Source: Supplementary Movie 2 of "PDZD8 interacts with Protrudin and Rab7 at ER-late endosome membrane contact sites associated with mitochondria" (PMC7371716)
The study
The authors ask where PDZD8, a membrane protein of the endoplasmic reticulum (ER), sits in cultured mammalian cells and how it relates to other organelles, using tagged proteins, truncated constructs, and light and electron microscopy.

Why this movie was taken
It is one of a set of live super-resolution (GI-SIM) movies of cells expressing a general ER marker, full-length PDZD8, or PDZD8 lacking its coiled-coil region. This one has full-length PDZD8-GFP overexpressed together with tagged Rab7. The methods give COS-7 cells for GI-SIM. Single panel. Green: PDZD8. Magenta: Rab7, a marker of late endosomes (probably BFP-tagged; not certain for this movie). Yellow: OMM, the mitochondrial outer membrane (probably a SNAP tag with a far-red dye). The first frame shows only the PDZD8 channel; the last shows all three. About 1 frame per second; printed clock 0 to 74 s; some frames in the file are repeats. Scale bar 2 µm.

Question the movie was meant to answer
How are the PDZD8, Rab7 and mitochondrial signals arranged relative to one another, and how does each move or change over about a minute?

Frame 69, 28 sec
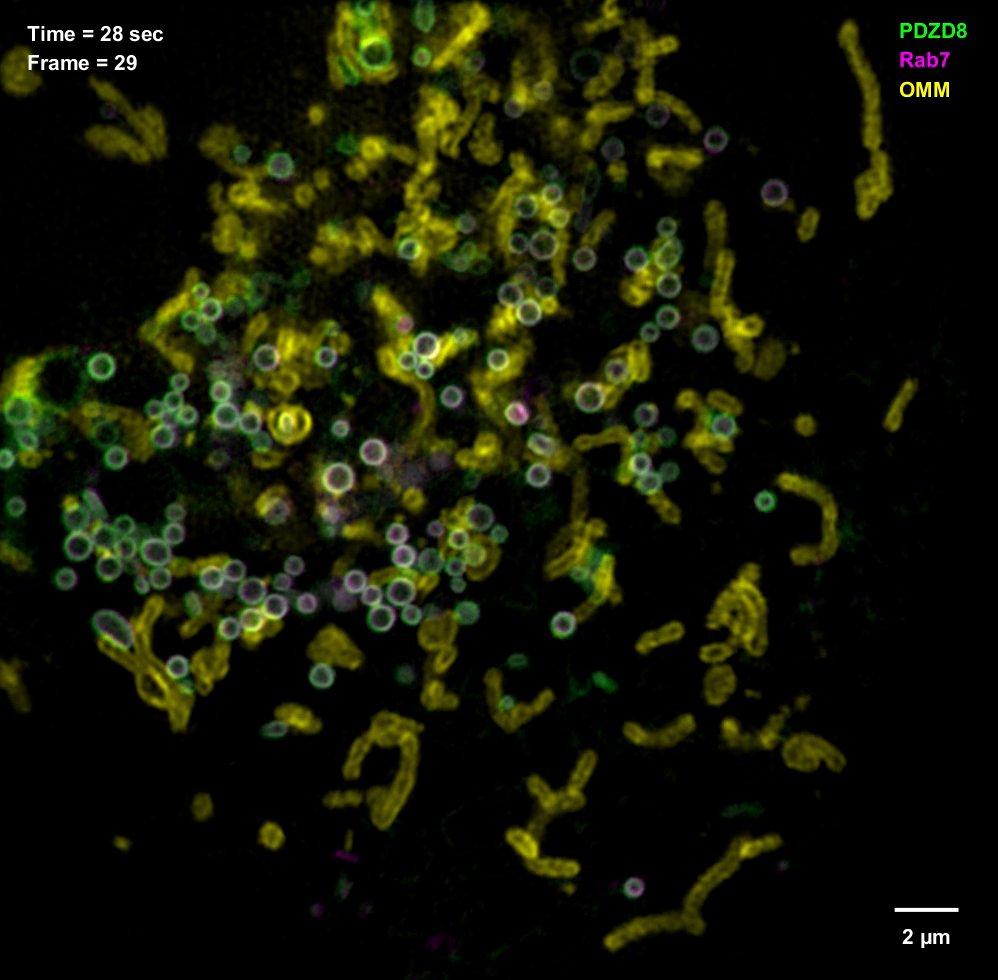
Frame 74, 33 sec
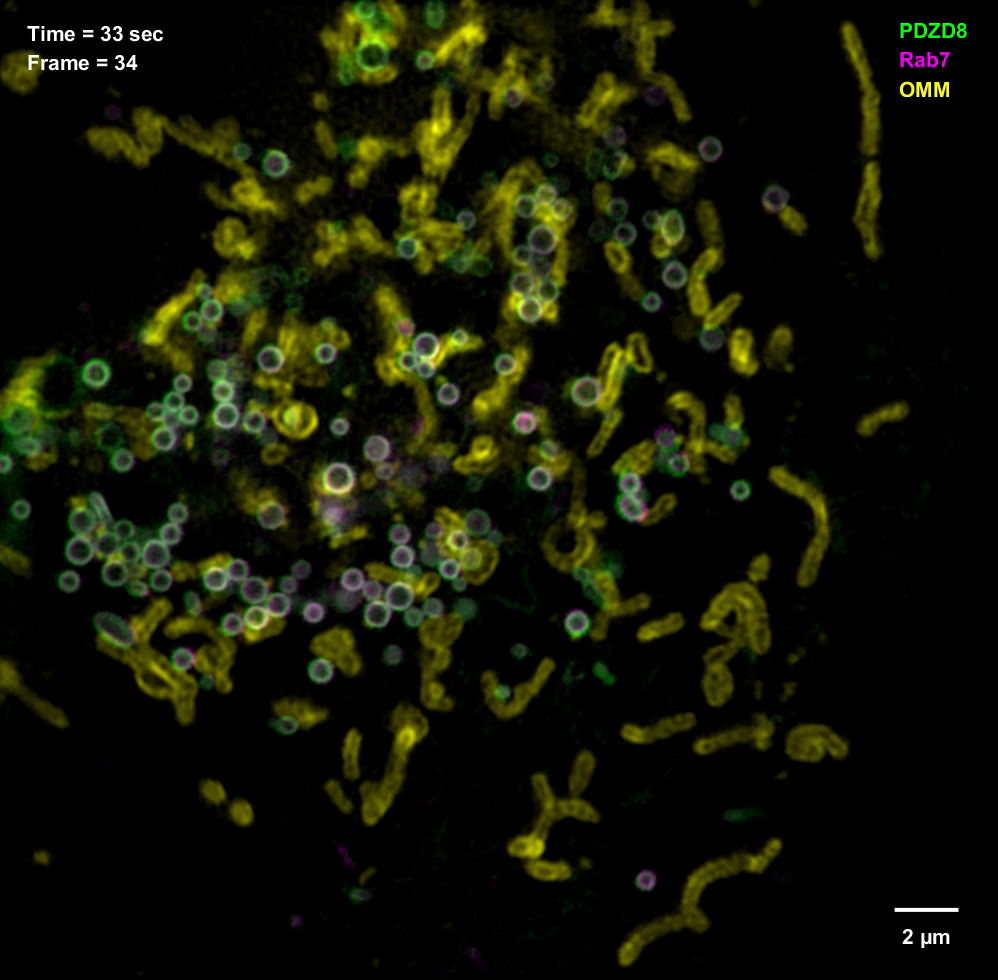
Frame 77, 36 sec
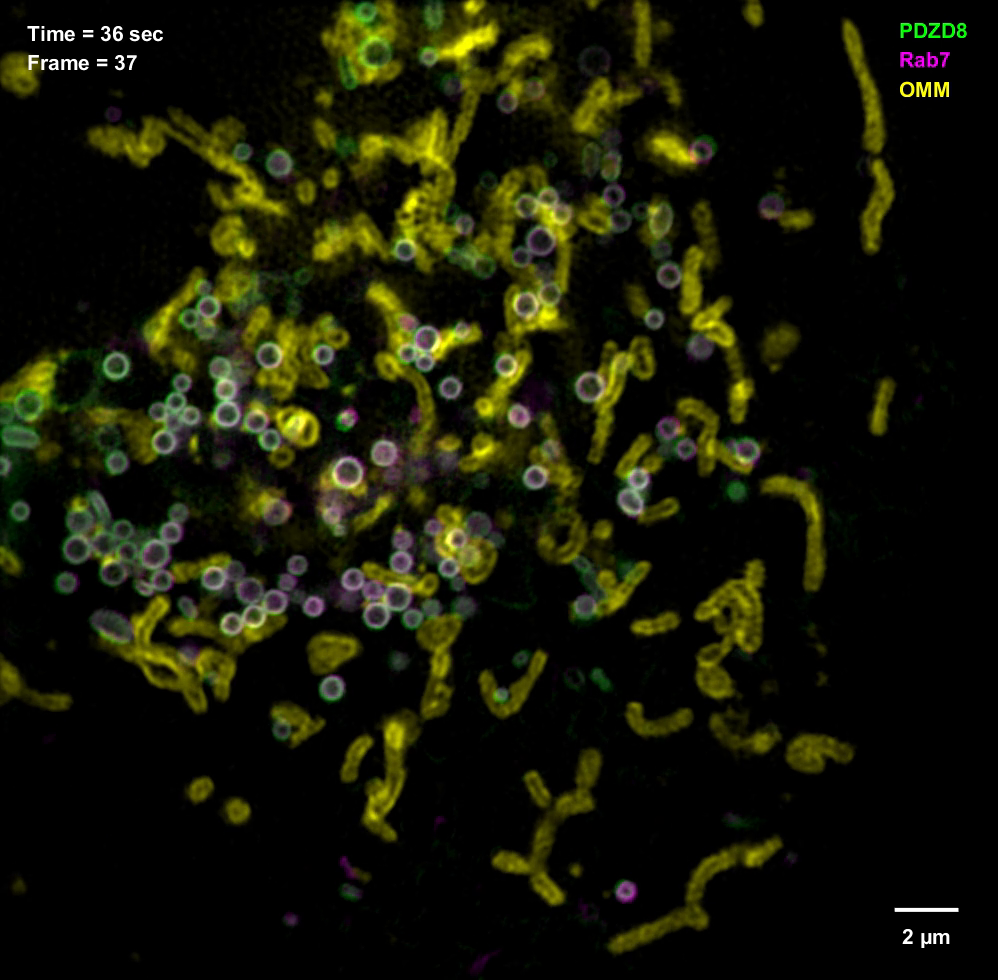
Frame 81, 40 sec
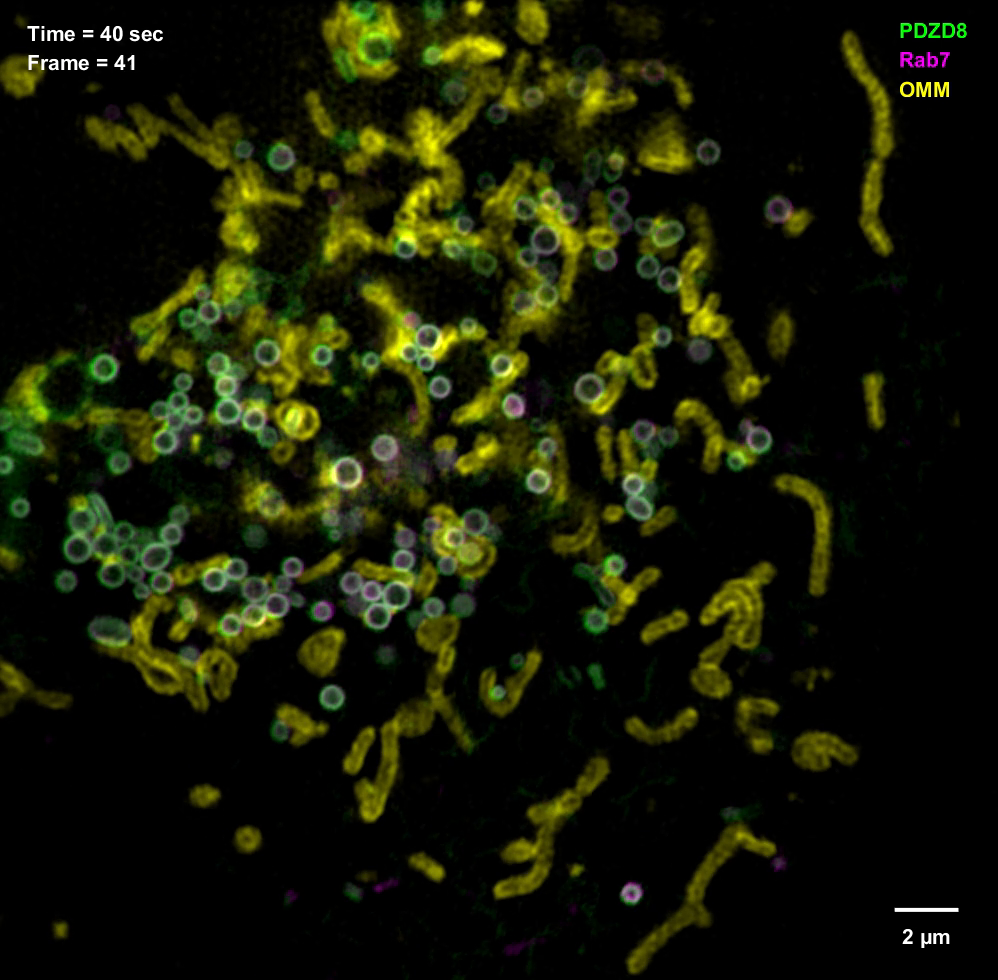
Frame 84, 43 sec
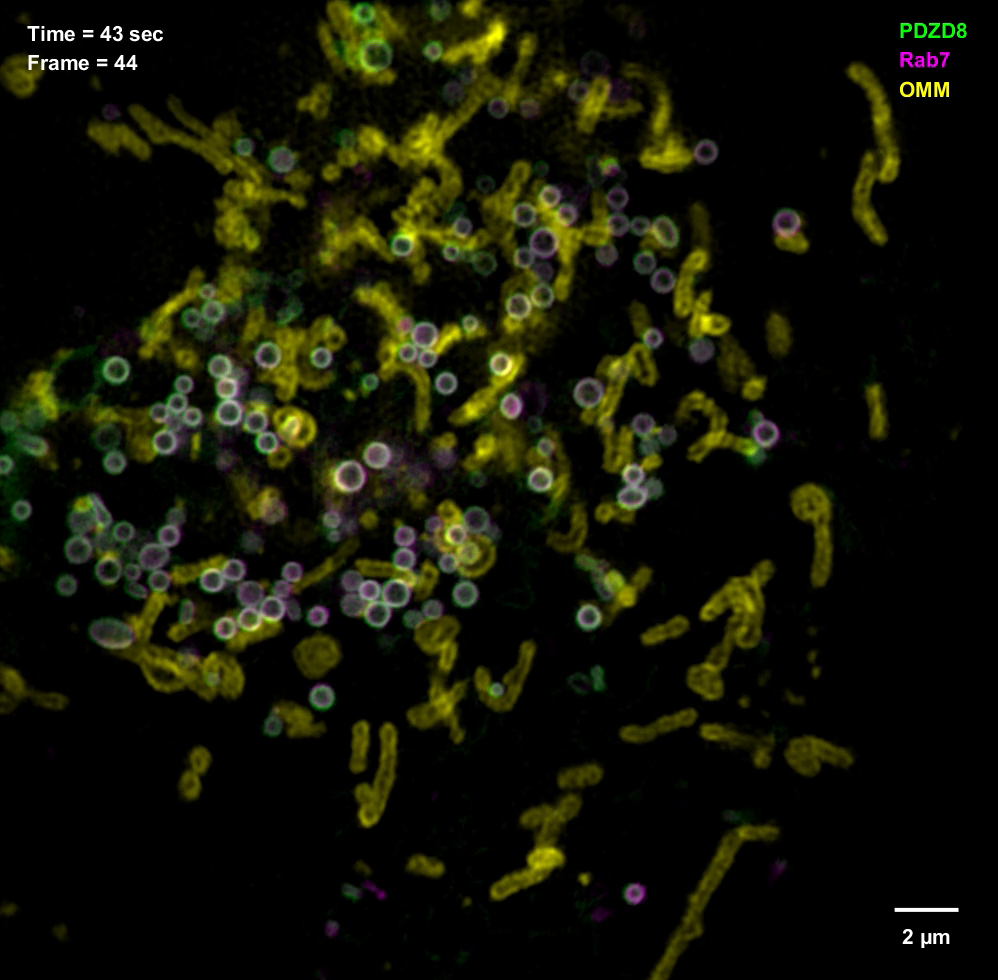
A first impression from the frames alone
Complete PDZD8 coats travel over 2 µm with no visible trailing ER thread. An ER-anchored protein should mark contact patches and stay continuous with the ER network. Here PDZD8 makes nearly complete rims that survive fast runs through cytoplasm where little other PDZD8 is seen, for example at 26-28 s and 47-50 s. Either a wrapping ER sheet slides along a dim tubule, or an ER fragment travels with the endosome, or overexpressed PDZD8 sits in the endosomal membrane itself. These have very different consequences for lipid transfer.

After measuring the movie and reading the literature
PDZD8 coat rides along with a moving endosome
In one cell making extra PDZD8 and Rab7, one late endosome kept its PDZD8 signal through two moves of about 2 µm, but the movie's display darkens faint signal so much that the missing ER thread behind it cannot show whether the coat is still joined to the ER.

No test that could decide what the coat is made of during a run was possible: this movie has no ER marker, no bleaching and no topology assay. What can be checked is whether PDZD8 travels with the endosome and whether a missing thread means anything.

PDZD8 does travel. One endosome in this cell made two runs over 2 µm: 2.30 µm out in about two seconds (fastest step 1.62 µm) and back, then 2.09 µm about twenty seconds later. A second isolated endosome made a shorter run with its PDZD8. PDZD8 signal was not lost on moving. A complete rim is seen before or after the runs, not reliably within them: in frames 66-68 and 87-91 the spot is striped or filled (centre/peak 0.59-0.88), and Rab7 appears beside PDZD8 by up to 463 nm because colours are taken in turn. The population of moving endosomes was not counted, since automatic links failed in the crowd.

The absent thread carries no weight. On the path, green was at or below controls in 3 of 5 frames, but frames 67 and 92 had signal above controls on or beside it, perhaps smear or halo. The display sets 71-96% of pixels in the boxes measured to zero. Visible peripheral ER falls into 238 pieces, whereas the delta-CC movie gives one dominant network. Offsetting Movie 4 to a similar black fraction cut its largest connected piece from 98% to 28%. The paper's still of this same cell shows faint reticular green. A joined tubule could be missed.

What the coat is remains inferred. The paper's Sec61b spheres and CLEM support ER held through Rab7, about 60%, but those are U2OS cells and not moving endosomes. Three constructs without the membrane anchor also coat Rab7 endosomes, so ER-free PDZD8 stays possible, about 25%; a detached ER fragment about 10%. The PDZD8 rim lies 15-25 nm outside Rab7 in most rings, but some go the other way, the rings are repeated measures, and there is no chromatic control. In Movie 4, where ER is visible, I saw no fast coat.

The paper reports rings and reduced motility; SNX19 work shows motile endolysosomes staying on ER tubules. What is left is one endosome's two runs: a modest case of a known kind. Unclipped data with an ER marker would settle it.

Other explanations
1. PDZD8-GFP (intact, mis-sorted, or a C-terminal fragment) sits directly on the endosome without ER, about 25%. For: three constructs without the TM (27-1154, 300-1154, 800-1154) coat Rab7 endosomes; PDZD8 is overexpressed. Against: Sec61b and CLEM at such endosomes in U2OS. Untested in movers.
2. A detached ER fragment travels with the endosome, about 10%. For: PDZD8 signal is kept and no thread is clear. Against: the thread test has no power, and residual signal above controls is present at frames 67 and 92.
3. Tracking or overlay artefact, about 5%. For: identity between the two runs is by eye; magenta/green splitting at frames 67-68 is an acquisition-order artefact. Against: isolated object, distinct frames, both colours move, similar signal before and after.

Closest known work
Nearest opened: PMC8316374 (SNX19, by keyword). Same: moving endolysosomes keep ER association (SNX19-negative motile ones lie with KDEL-labelled tubules about 80% of the time). Differs: its tether marks mostly static endolysosomes, no full PDZD8 coat.
PMC7371716 (source, opened): rings, ER marker at rings, CLEM and reduced motility are the same; coat during a run not described in the passages read.
PMC10243584 (review, opened by keyword): cites Friedman 2013, contacts increase as endosomes mature; that paper was not read (guessed id, failed).
PMC7486383, PMC8458453, PMC7769939: search abstracts only, not opened.
Left as new: only that one endosome kept its PDZD8 signal through two 2 µm runs, plus a shorter run by a second.

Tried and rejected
Trailing-line intensity: mixed (3 of 5 frames at or below controls on the path; frames 67 and 92, weakly 91, above controls on or beside it) and without power after clipping. The offset test on Movie 4 is an emulation in another cell at another magnification. Ring-radius difference: positive but uncontrolled. Time-averaging the sparse gap: 0.66 in the path box against 0.01-0.09 outside the cell, but the endosome's own halo contributes. Automatic tracking: link errors in the crowded centre (1,250 steps over 0.6 µm, some alternating between neighbours), so no population motility is claimed. Rim fraction above half-median was 1.0 in every frame and minimum/median does not separate ring from disc.

